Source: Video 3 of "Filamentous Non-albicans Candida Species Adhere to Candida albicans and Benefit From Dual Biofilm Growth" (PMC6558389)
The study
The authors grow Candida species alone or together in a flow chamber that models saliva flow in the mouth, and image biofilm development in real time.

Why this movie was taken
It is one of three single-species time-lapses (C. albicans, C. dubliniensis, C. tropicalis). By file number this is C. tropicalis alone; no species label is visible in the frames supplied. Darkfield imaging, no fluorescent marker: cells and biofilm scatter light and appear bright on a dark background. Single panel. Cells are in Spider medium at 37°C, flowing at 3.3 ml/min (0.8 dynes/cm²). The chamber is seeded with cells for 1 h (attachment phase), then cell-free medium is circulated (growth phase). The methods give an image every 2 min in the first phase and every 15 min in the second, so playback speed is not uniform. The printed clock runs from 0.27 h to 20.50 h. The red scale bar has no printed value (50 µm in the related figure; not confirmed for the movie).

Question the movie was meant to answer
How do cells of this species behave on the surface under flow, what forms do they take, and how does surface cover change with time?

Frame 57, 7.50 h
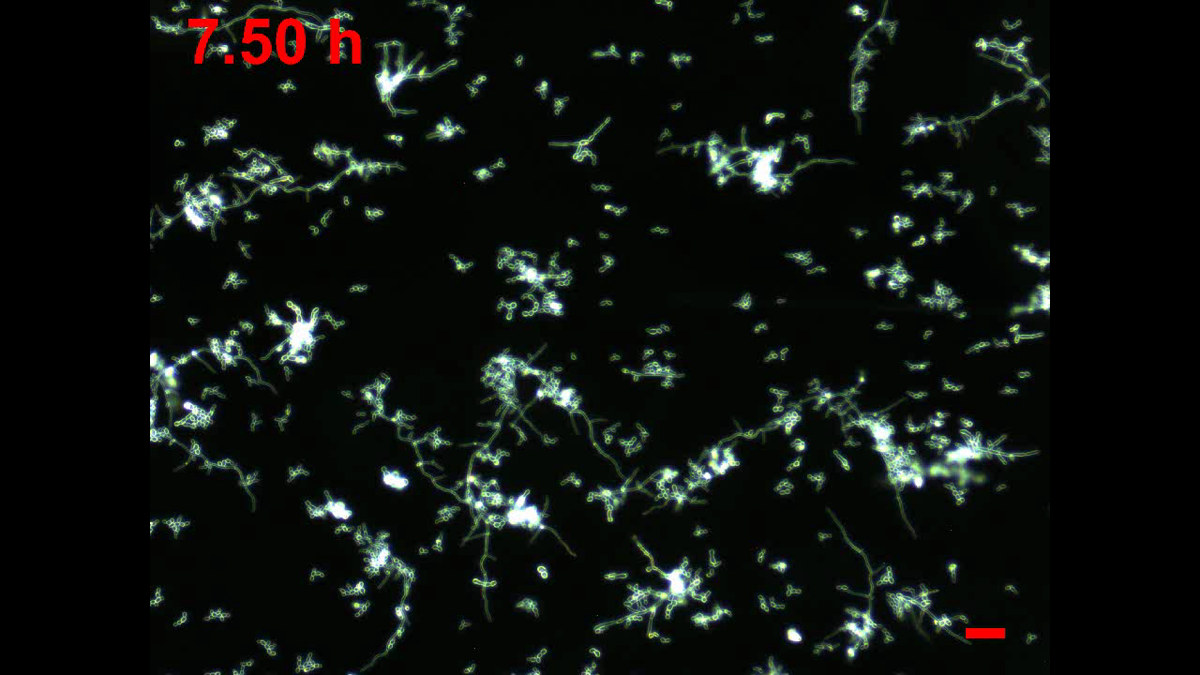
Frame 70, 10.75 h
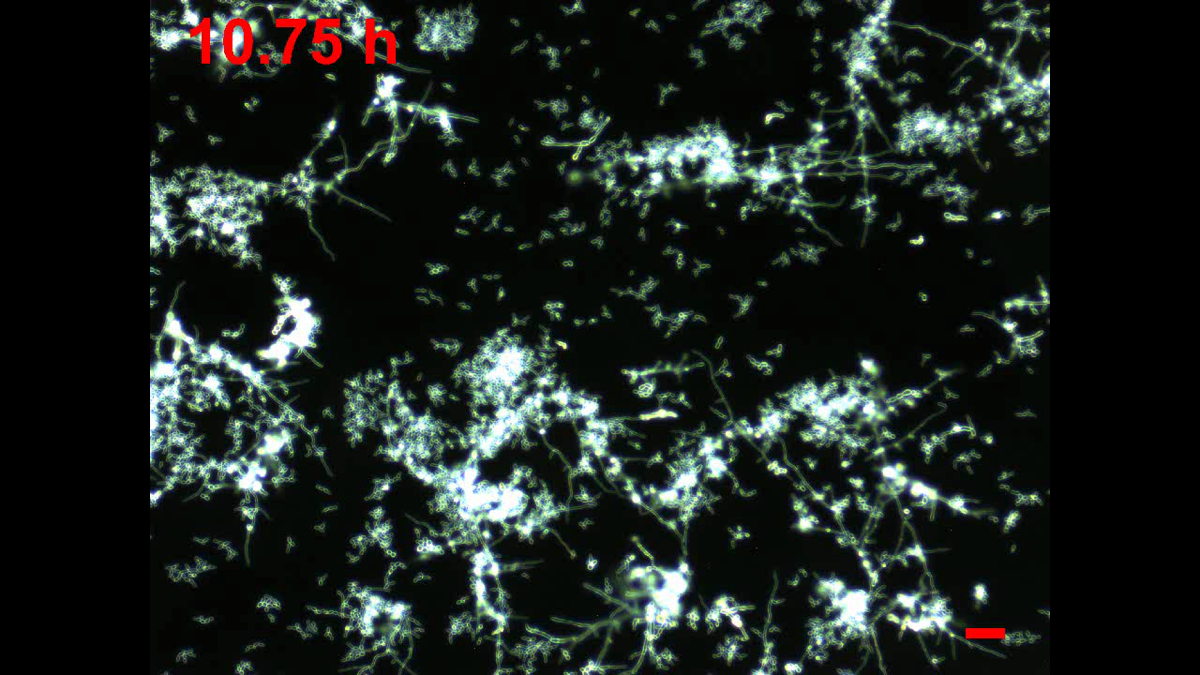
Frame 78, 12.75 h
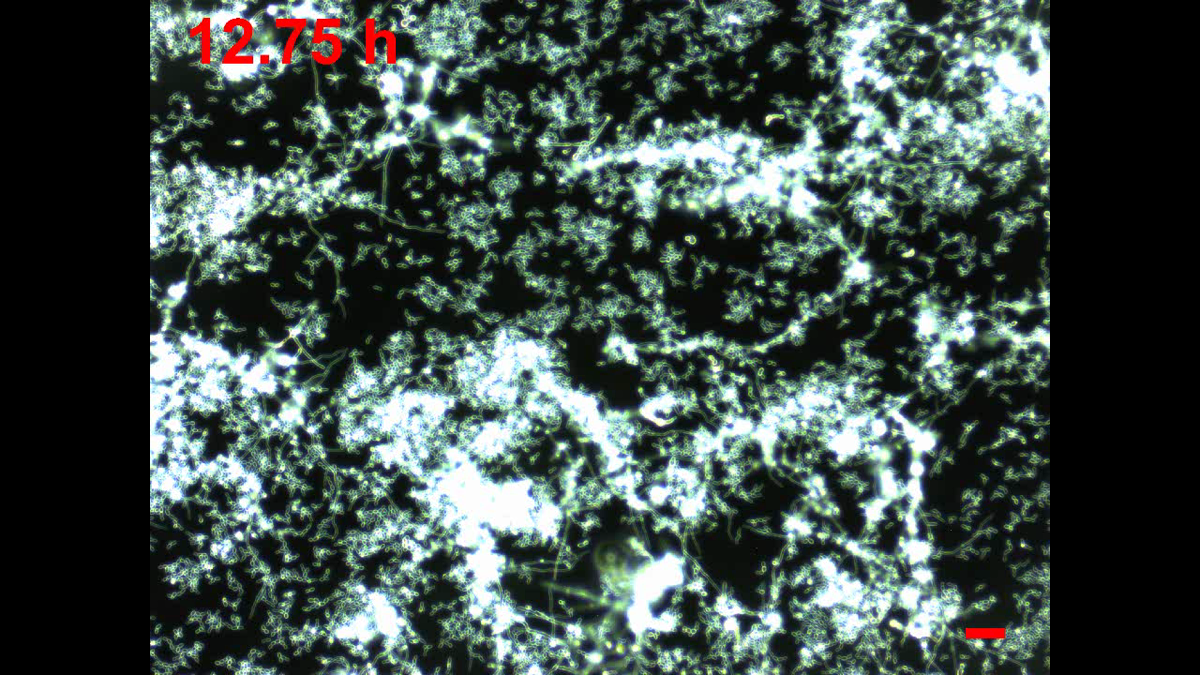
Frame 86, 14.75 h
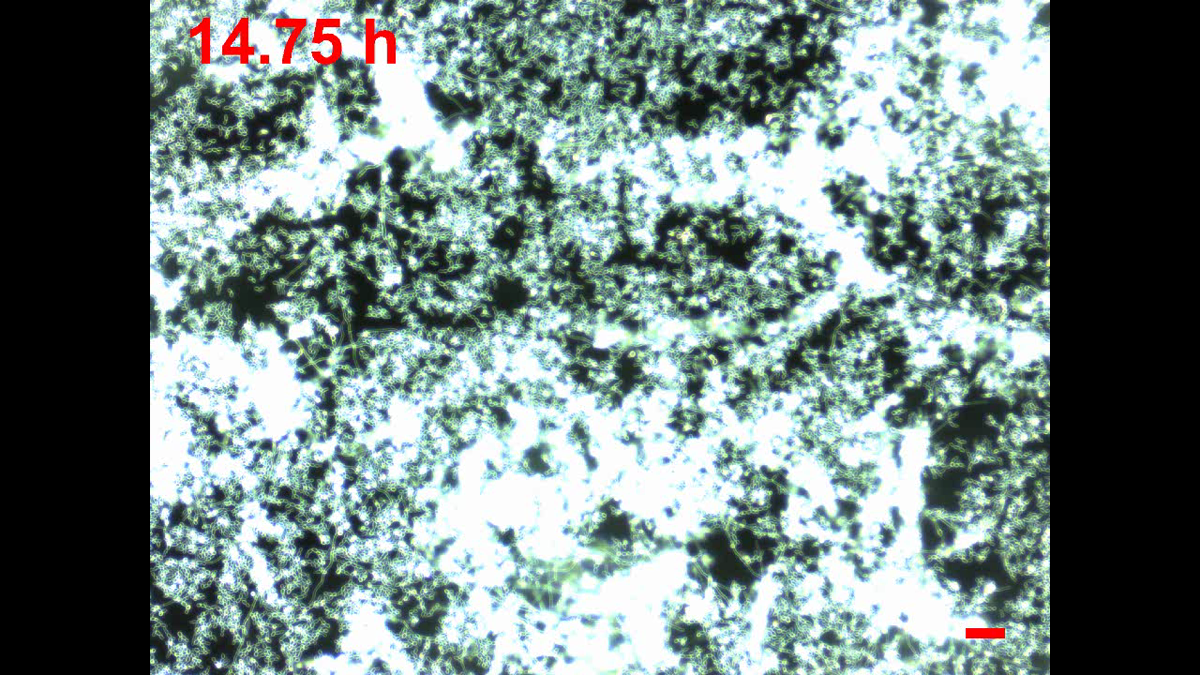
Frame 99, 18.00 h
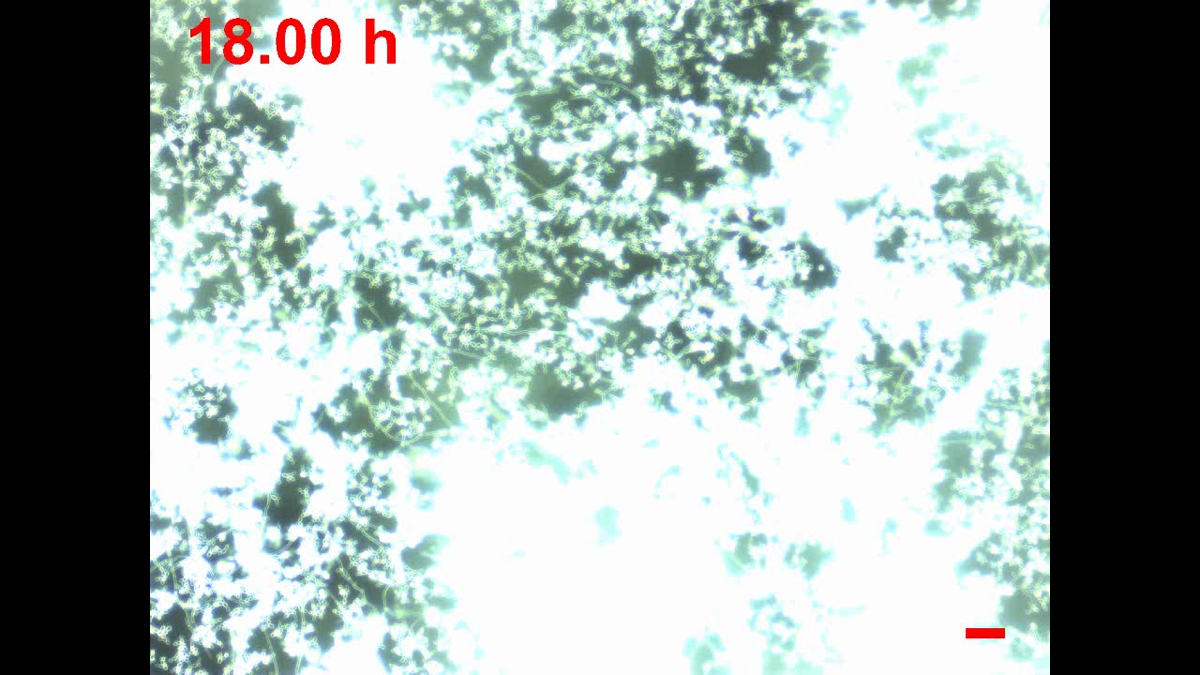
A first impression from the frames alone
The filament remnant of a collapsed aggregate appears to become one of the largest late masses. Seen: the upper-left aggregate loses most of its cells by 7.25 h and leaves a small forked remnant (7.50-8.25 h). The left-edge filament reaches it by 9.00 h, more filaments radiate from this node by 11.00-11.75 h, and it becomes a saturated mass by 14.00 h that survives the losses by 17.00, 18.25 and 19.25 h and expands to 20.50 h. The cell-packed single-strand band to its left and the upper-centre band thin out instead. Inference: crossing filaments, more than early cell mass, may predict which sites persist. The notes treat the collapse and the late mass separately.

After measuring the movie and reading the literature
Stripped filament remnant regrows; crossings do not predict survival
In one C. tropicalis biofilm under flow, a forked filament remnant left by a lost clump became part of the second-largest late mass, but only 1 of 4 collapsed clumps did so, filament crossings did not predict survival, and filament-rich places were clearly spared in only 1 of 4 sudden losses.

C. tropicalis under flow grows as budding clumps with a minority of filaments, and the paper says the clumps tend to detach. The reader saw one stripped aggregate become a late mass and proposed that crossing filaments predict which sites persist.

What came out against this comes first. Crossings fail: once filament and cell cover are counted, crossing density has no positive effect; 1 of the 10 densest junctions ended among the top tenth at 17.00 h, against 5 of the 20 sparser ones, and the densest nearly emptied. Nor is the history common: of 4 aggregates that collapsed near 7.25 h, 1 became a top-ranked late mass. The other collapsed site with filaments had more of them and ended middling.

The site history itself is confirmed. The field does not drift. The aggregate collapses at 7.25 h, a forked remnant stays, and the left-edge filament reaches it at 8.75 h. The remnant's clump thickens and merges into a mass by 13.5 h that lies in the second-largest saturated patch in 4 of 4 late frames measured, while the left and upper-centre bands fall. But the colony above also contributes a filament and a bright strand.

A narrower relation survives. In the loss at 14.25 h, given brightness beforehand, filament-rich tiles kept biomass (0.31) and cell-rich tiles lost it (-0.27), far outside 30 ordinary steps (-0.11 to 0.17 and -0.11 to 0.08), and in both halves of the field. At 17.00, 18.25 and 19.25 h the filament effect is 0.05, 0.04 and 0.10, within the ordinary range; the cover effect only just exceeds it in two. So this is 1 of 4 losses. Later differences largely carry forward what was set by 14.25 h. Videos 1 and 2 show no visible losses, and there cell cover predicts late mass, but they are other species.

The likeliest reading is that loosely held yeast clumps sloughed at 14.25 h while filament-bearing patches stayed. The association is seen; anchoring is not tested, and exposure change, saturation and an imperfect filament filter limit it. The nearest opened paper already shows that hyperfilamentous C. albicans strains detach less; the source gives the clump-detachment half as field averages, and its 7 h supplementary image shows filaments with clumps but no survival map. What is left as new is a local version in one field and one loss: a modest new case of a known kind. Replicate fields with hand-traced filaments and depth would decide it.

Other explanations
1. Late mass follows mass already present (about 35% as sufficient after 14.25 h). For: brightness at 14.00 h is the best raw predictor of 17.00 h (0.53 against 0.45 for filament), and filament adds little once 14.25 h brightness is controlled. Against: at 14.25 h itself cover turns negative given pre-loss brightness.
2. Material from the colony above, or detached upstream, collects on the node (about 35% as a main contributor; not exclusive). For: upper filament and strand. Against: the remnant clump thickens in place over frames 70-79. Growth-phase medium is filtered, but upstream detachment remains possible.
3. Chance: one of several collapsed aggregates happened to end in a large mass (about 40%). For: 1 of 4, and the other filament-bearing one ended middling. Against: only that tile-level filament association extends beyond this site.
4. Exposure or haze change mimics losses (about 10%). For: contrast ratios 0.68 and 0.79 from few pixels. Against: within-frame ranks and patterns change.
5. Ridge filter or saturation artefact (about 20% for the tile result): the filter also fires on colony edges, late masses are saturated, and the shift test is approximate.
6. Crossings cause persistence (about 5%): contradicted.

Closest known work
Nearest: PMC6707306 (opened, passages). Same laboratory's flow system, C. albicans; hyperfilamentous mutants detach less and gain nearly 10-fold late growth; hyphal morphogenesis supports adhesion maintenance. Same principle, between strains. What is left as new is only a place-by-place association within one C. tropicalis field, clear in 1 of 4 losses.
PMC6558389 (source, opened): yeast clumps detach; field averages to 12 h; no local map or late losses.
PMC5715965 (opened, passages): a C. albicans microcolony can grow from one branching hypha; detachment rate predicts biomass. Close to remnant-to-mass; no collapse and regrowth in the passages read.
PMC2647545 (opened, passages): a whole early C. albicans biofilm detaches with hyphae at its edges, so hyphae do not always hold a biofilm.
PMC6173444: opening of abstract seen in search only; C. albicans microcolonies under flow.

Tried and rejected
Drift: rejected. Exposure as sole cause of losses: not supported, contribution not excluded. Crossings as predictor: raw r 0.26-0.38 in 45 px tiles at 17.00-20.50 h, lost or negative after filament cover. Node alone driving the tile result: rejected. Filament retention in every loss: rejected, 1 of 4; the 17.00 h step was also null by a second conditioning (0.02/0.14), and 19.25 h was 0.14/0.15 (p 0.03/0.22). Collapse-then-dominance as a repeated history: 1 of 4. General growth rule: Video 2 filament given cover about zero; Video 1 weak, 0.04-0.29, with some values beyond the shift null; cover given filament 0.54-0.68 and 0.21-0.64, but other species and earlier windows. Early 6-7 h brightness: 0.16-0.18 (45 px) or about 0.3 (75 px) at 17.00-20.50 h. A check failed on a syntax error. Videos 4 and 5 were viewed only. Not run: hand-traced filaments, confocal depth, replicate fields (not available).

